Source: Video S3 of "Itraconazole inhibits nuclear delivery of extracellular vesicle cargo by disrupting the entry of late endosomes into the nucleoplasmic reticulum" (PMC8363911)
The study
The authors ask how cargo of extracellular vesicles taken up by a cell reaches its nucleus, and test whether drugs affect this. They focus on late endosomes and on invaginations of the nuclear envelope (the nucleoplasmic reticulum), using cultured human cancer cells.

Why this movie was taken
It is the drug-treated member of a set that also has solvent (DMSO) and hydroxy-itraconazole movies. Living SW480 human colon cancer cells were given 10 µM itraconazole, an antifungal, for 5 h before filming. Green is ER-GFP (GFP with ER targeting and KDEL sequences), labelling the peripheral ER and nuclear envelope, including its invaginations. Red is Rab7-RFP, labelling late endosomes. Single panel; one optical section (0.2 µm), one frame every 20 s for about 5 min; printed clock (min:s) from 00:00 to 04:40. The scale bar is unlabelled; the related figure uses 5 µm, not confirmed for this movie.

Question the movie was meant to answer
Where are the Rab7-RFP late endosomes relative to the ER-GFP-labelled nuclear envelope and its invaginations, and how do they move over time?

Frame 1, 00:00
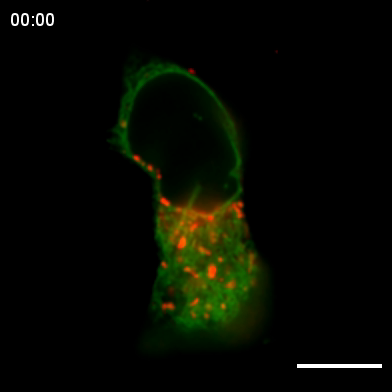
This SW480 cell carries a connected membrane system in which the peripheral ER continues into the outer nuclear membrane, and the nuclear envelope can fold inward as tubes that bring cytoplasm deep into the nucleus. Late endosomes, marked by Rab7-RFP, normally travel along microtubules and form contacts with the ER. In earlier work, Rab7, the oxysterol-binding protein ORP3 and the ER protein VAP-A were linked to tethering late endosomes inside these invaginations, a possible route for vesicle cargo to the nucleus. Itraconazole perturbs cholesterol handling and binds at least one related sterol-transfer protein, so the experiment asks whether late endosomes still reach and enter the folds after 5 h of drug.

Here the nucleus fills one end of the cell, and most late endosomes crowd into the ER-rich cytoplasm at the other. Several press against the envelope, including a row in the thin cytoplasm along one flank, so the drug has not kept them away from the nucleus. One slender ER-GFP tube enters the nucleoplasm from the endosome-rich side, yet its intranuclear part holds no distinct Rab7 spot. The haze at its base is probably out-of-focus Rab7 signal. Faint intranuclear ER-GFP spots may be other invaginations cut across, also without Rab7. A single optical section cannot exclude endosomes above or below.

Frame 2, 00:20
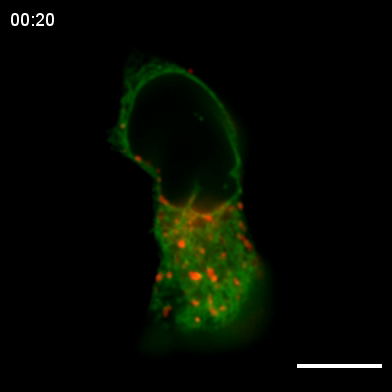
Late endosomes are still being transported 5 h into itraconazole, and one has probably entered the nuclear envelope invagination. At 00:00 its intranuclear part held only an even, faint tint; now a distinct Rab7-RFP streak lies along the lower half of the ER-GFP tube, several times brighter than the signal on either side. Its fit to the tube's line suggests a small endosome moving, or drawn out, in a narrow passage rather than shifting haze. The entry step was not caught, and an endosome just above or below the tube cannot be excluded.

Within 20 s the Rab7 pattern in the ER-rich cytoplasm is largely rearranged, while the ER and nuclear outline barely change, so the endosomes are moving through a stable cell. Microtubule motors probably drive this, although at 20 s spacing few individuals can be followed, and some have probably left the optical section. The cluster at one corner of the nuclear base has thinned, with Rab7 spots now strung along the adjacent cell edge.

Endosomes against the envelope look steadier: one at the opposite corner and one near the middle of the base remain almost in place, as expected if they are tethered or confined there. Along the thin flank, several have faded.

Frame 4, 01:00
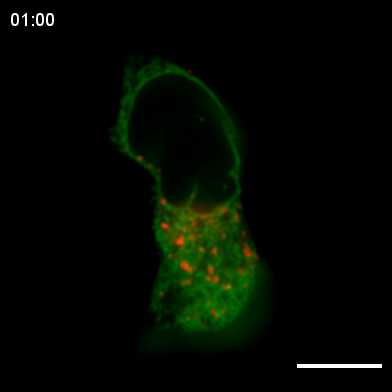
The late endosome in the nuclear envelope invagination goes deeper, then turns back. The Rab7-RFP streak on the lower tube at 00:20 is replaced at 00:40 by a compact spot slightly more than halfway from mouth to tip, and by 01:00 the spot is dimmer and closer to the base. Presence on the tube in three successive frames argues against passing haze, and a shift inward and then outward fits movement along the fold more than a fixed attachment. If these signals are one endosome, itraconazole has not closed this fold to it; one endosome does not show that entry is normal, and the crossing of the mouth was not resolved.

Contacts on the outer envelope differ. The corner endosome stays, as does the short row along the flank, but the spot near the middle of the nuclear base loses about half its brightness by 00:40 and remains as a blurred patch, so it may have slipped partly out of the section. In the cytoplasm, many endosomes shift or leave the section, yet one large one barely moves, so low mobility is not unique to contact with the nucleus.

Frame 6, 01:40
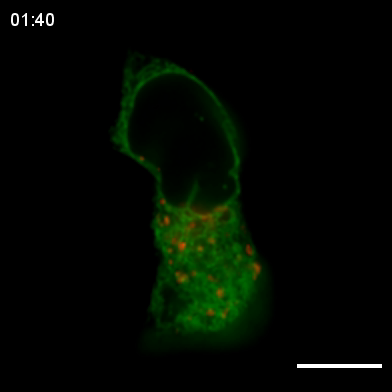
The late endosome in the nuclear envelope invagination does not stay. Its small Rab7 spot, already sliding toward the base at 01:00, is lower at 01:20, and by 01:40 the tube shows ER-GFP alone. The steady direction suggests that it moved back toward the cytoplasm, but a drop out of the optical section would look the same. From the streak at 00:20 to the last spot at 01:20 the visit lasted at least a minute and less than 100 s, which, with the change of position, argues against firm tethering. Whether itraconazole shortens such visits can only be judged against the DMSO cell.

The tube itself persists, so losing the endosome did not require the fold to collapse. The corner endosome still holds at the envelope, while the flank row drops from four spots to two. In the cytoplasm, the large endosome barely shifts as its neighbours regroup, and those along the cell edge gather into two elongated clusters. Total Rab7 signal has fallen to about a third of its starting value while ER-GFP has lost less than a tenth, which fits bleaching of the RFP. The tube spot vanished far faster than that, so bleaching alone does not explain its loss.

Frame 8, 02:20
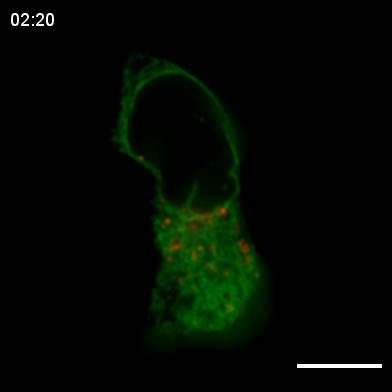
A late endosome becomes prominent at the nuclear envelope in this treated cell, but it does not go into the invagination. At the nuclear corner beside the endosome-lined cell edge, a Rab7 patch that had lingered since about 00:40 sharpens by 02:00 and becomes a bright, compact spot against the envelope at 02:20. It brightens while Rab7-RFP as a whole is fading, so more Rab7 has come into view there: a new endosome may have arrived, or one already beside the envelope may have risen into the section. The gap in the ER just beneath it closes at the same time. The tube, a short distance away, keeps its shape and shows no distinct Rab7 spot.

The endosome at the opposite corner, earlier the steadiest, loses half its signal between 02:00 and 02:20, far more than the overall fading, though a faint spot keeps its place. It is probably leaving the section, and lasting tethering there is less certain. One flank endosome stays put.

Along the cell edge, the clusters lie closer to the nucleus than at 01:40, and several large endosomes have vanished from the far cytoplasm. Inward transport, probably dynein-driven, could contribute, but identities are uncertain and movement out of the section would also explain the losses.

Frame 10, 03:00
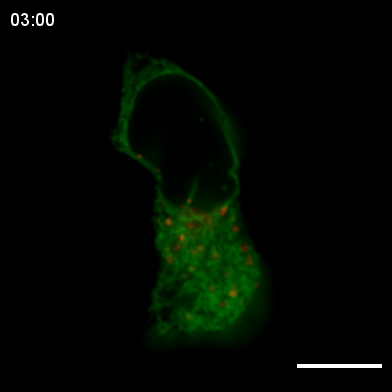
A late endosome is again at the nuclear envelope invagination. No distinct Rab7 spot marks the ER-GFP tube at 02:40, but by 03:00 a compact one sits on its lower part, just inside the nuclear outline. It could have moved in from the endosome-rich base or risen into the section; the path was not caught. It may be the earlier endosome returning or a different one. A second appearance on the same tube makes a single chance overlap less likely and suggests that the fold remains accessible after itraconazole, though it does not show normal entry or retention.

The recently arrived corner endosome stays at the envelope, slightly elongated, and two flank endosomes remain nearly in place. Elsewhere traffic continues: the edge cluster loosens into separate spots, and endosomes are again distinct in the far cytoplasm. This weakens the earlier suggestion of net inward transport and fits back-and-forth movement or changes in focus.

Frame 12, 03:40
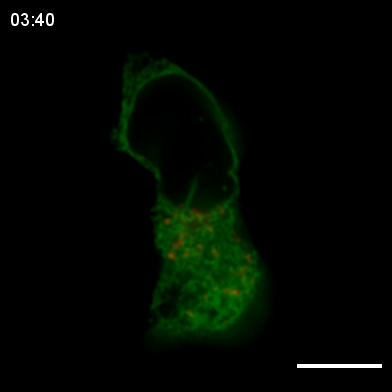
The second late endosome visit to the nuclear envelope invagination is even shorter than the first. The Rab7 spot seen on the lower tube at 03:00 is gone by 03:20, and the ER-GFP tube stays bare at 03:40 although its shape and position hold. With absence on both sides, the spot was in view for less than 40 s, so this appearance is weaker evidence of entry than the first. The endosome may have slipped back to the base or left the section. A faint Rab7 spot beside the tube's mouth has kept its place there since at least 02:20 without going in, so holding at the opening does not ensure entry.

Other envelope contacts differ in how long they last. The newer corner endosome holds through 03:20, then drops to less than half as a dim, diffuse patch, and the flank pair falls to one spot, the same steady one as before, only fainter. In the cytoplasm, a large endosome appears at the cell edge at 03:20, but only smaller, scattered spots are there at 03:40. Transport or focus changes could explain this; fission was not seen.

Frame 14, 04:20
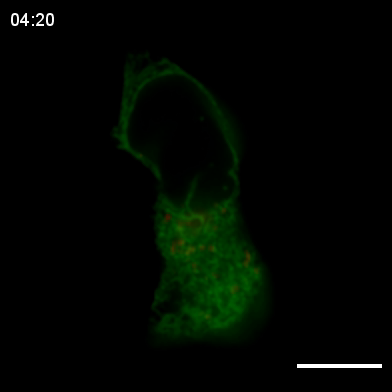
Late endosomes reach the nuclear envelope invagination a third time, again only briefly. At 04:00 a small Rab7 signal, drawn out along the tube, lies on its lower part just inside the nucleus; by 04:20 the tube shows ER-GFP alone. The signal was in view for less than 40 s. Three appearances on nearly the same stretch make chance overlap less likely and suggest repeated short visits, by one endosome or several, rather than firm tethering. The faint spot at the tube's mouth is still there at 04:00, so it was probably not the visitor.

The tube persists, and at 04:20 its base can be traced into the ER beneath the nucleus, supporting the idea that it is a true fold of the envelope. One flank endosome remains, faintly. In the cytoplasm, a large endosome near the far edge holds its place while others regroup or vanish. Fewer spots are distinct, but bleaching and a slight focus shift probably contribute, so this is not evidence of endosome loss.

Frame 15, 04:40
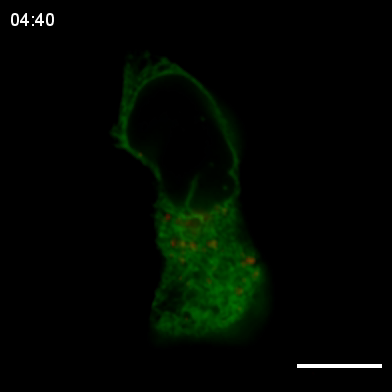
The late endosomes keep regrouping in the cytoplasm, while the nuclear envelope invagination ends the recording without one. Its ER-GFP tube keeps its shape and carries no distinct Rab7 spot, although diffuse Rab7 signal still lies in the ER-rich cytoplasm just outside its mouth. A nearby endosome pool and an open-looking fold are therefore not enough to keep the tube occupied. Weak tethering after itraconazole could explain that, but so could normally brief visits or endosomes outside this section; the DMSO cell is needed to decide.

Beneath the nucleus, a loose group resolves into a row of separate endosomes, and the elongated cluster at the cell edge becomes a compact, bright spot, through clustering or a change in orientation or focus; fusion was not seen. The large endosome deeper in the cytoplasm shifts only slightly, and one flank endosome remains at the envelope. Several spots are brighter than at 04:20, so focus, more than bleaching, probably explains that dip.

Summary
In this SW480 cell, the ER is continuous with the nuclear envelope, which folds inward as a slender tube opening into the endosome-rich cytoplasm. Rab7-RFP late endosomes, probably carried by microtubule motors, move through this ER and meet the envelope, where ER contacts may hold them. Five hours into itraconazole, that traffic continues: by 00:20 the cytoplasmic endosomes had regrouped around a nearly unchanged nucleus, and they kept doing so until 04:40. Rab7 signal appeared on the tube three times. The first lasted from 00:20 to 01:20: a streak on the lower half, then a spot just past mid-tube at 00:40, then a retreat toward the mouth. The others (03:00 and 04:00) stayed low and were seen in one frame each. Between visits the tube stayed in place without distinct endosomes. Contacts along the rest of the envelope also changed: the first corner endosome halved at 02:20 and was gone by 03:20, the opposite corner brightened at 02:20 and dimmed at 03:40 to a weak spot that stayed, and the flank row fell from several spots to one. Total Rab7 signal fell to about a sixth while ER-GFP lost about a quarter, so bleaching hides faint endosomes late in the movie.

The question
Most late endosomes lie in the ER-rich cytoplasm beneath the nucleus, with some against its envelope (00:00, 02:20). They move and regroup continually. Only occasionally does a Rab7 spot overlap the invagination, and it does not stay; the tube is bare at 02:20, 03:40 and 04:40. The inward and outward shift between 00:20 and 01:20 is the best evidence that an endosome really travelled in the fold. In other work, itraconazole prevented Rab7 from binding VAP-A and ORP3, and late endosomes were absent from such folds [PMC10415338, PMC12224920]. In another itraconazole-treated cell, filmed at higher magnification, endosomes gathered in a fold's wide mouth and along the envelope, but no distinct spot entered its narrow stem. The visits here therefore suggest an incomplete block in this cell, or endosomes passing just above or below the tube; the frames do not themselves report the treatment. The movie answers the question partly: positions and turnover are clear, but a single section every 20 s cannot prove entry, follow paths or count every endosome. It cannot show that the drug reduces entry or retention without the DMSO and hydroxy-itraconazole movies.

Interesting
First, a flank endosome sits at nearly the same envelope site in all 15 frames and fades only as much as Rab7 overall, whereas tube visits are brief. Another faint spot holds beside the tube's mouth from 02:20 to 04:00. The outer envelope may hold endosomes by contacts that the fold lacks or the drug spares, or the thin cytoplasm may trap them. Confidence is moderate, because replacement by another endosome is possible. Faster volumetric tracking with VAP-A and ORP3 labels, with and without depletion, would test this.

Second, diffuse Rab7 signal persists near the tube's mouth. The fold may open near a microtubule-organizing centre that gathers endosomes and supplies visitors. Confidence is low, since the signal may be out-of-focus endosomes. Labelling centrosomes and microtubules, then depolymerizing microtubules, would test it.

Third, the tube's tip lies slightly deeper in the nucleus at 04:40 than in the first minutes, by roughly a tenth of the tube's length, and small intranuclear ER-GFP spots persist without distinct Rab7. The fold may be extending, and the spots may be endosome-free invaginations. Confidence is low, because tilt could mimic growth. Three-dimensional imaging with a lamin label would tell.

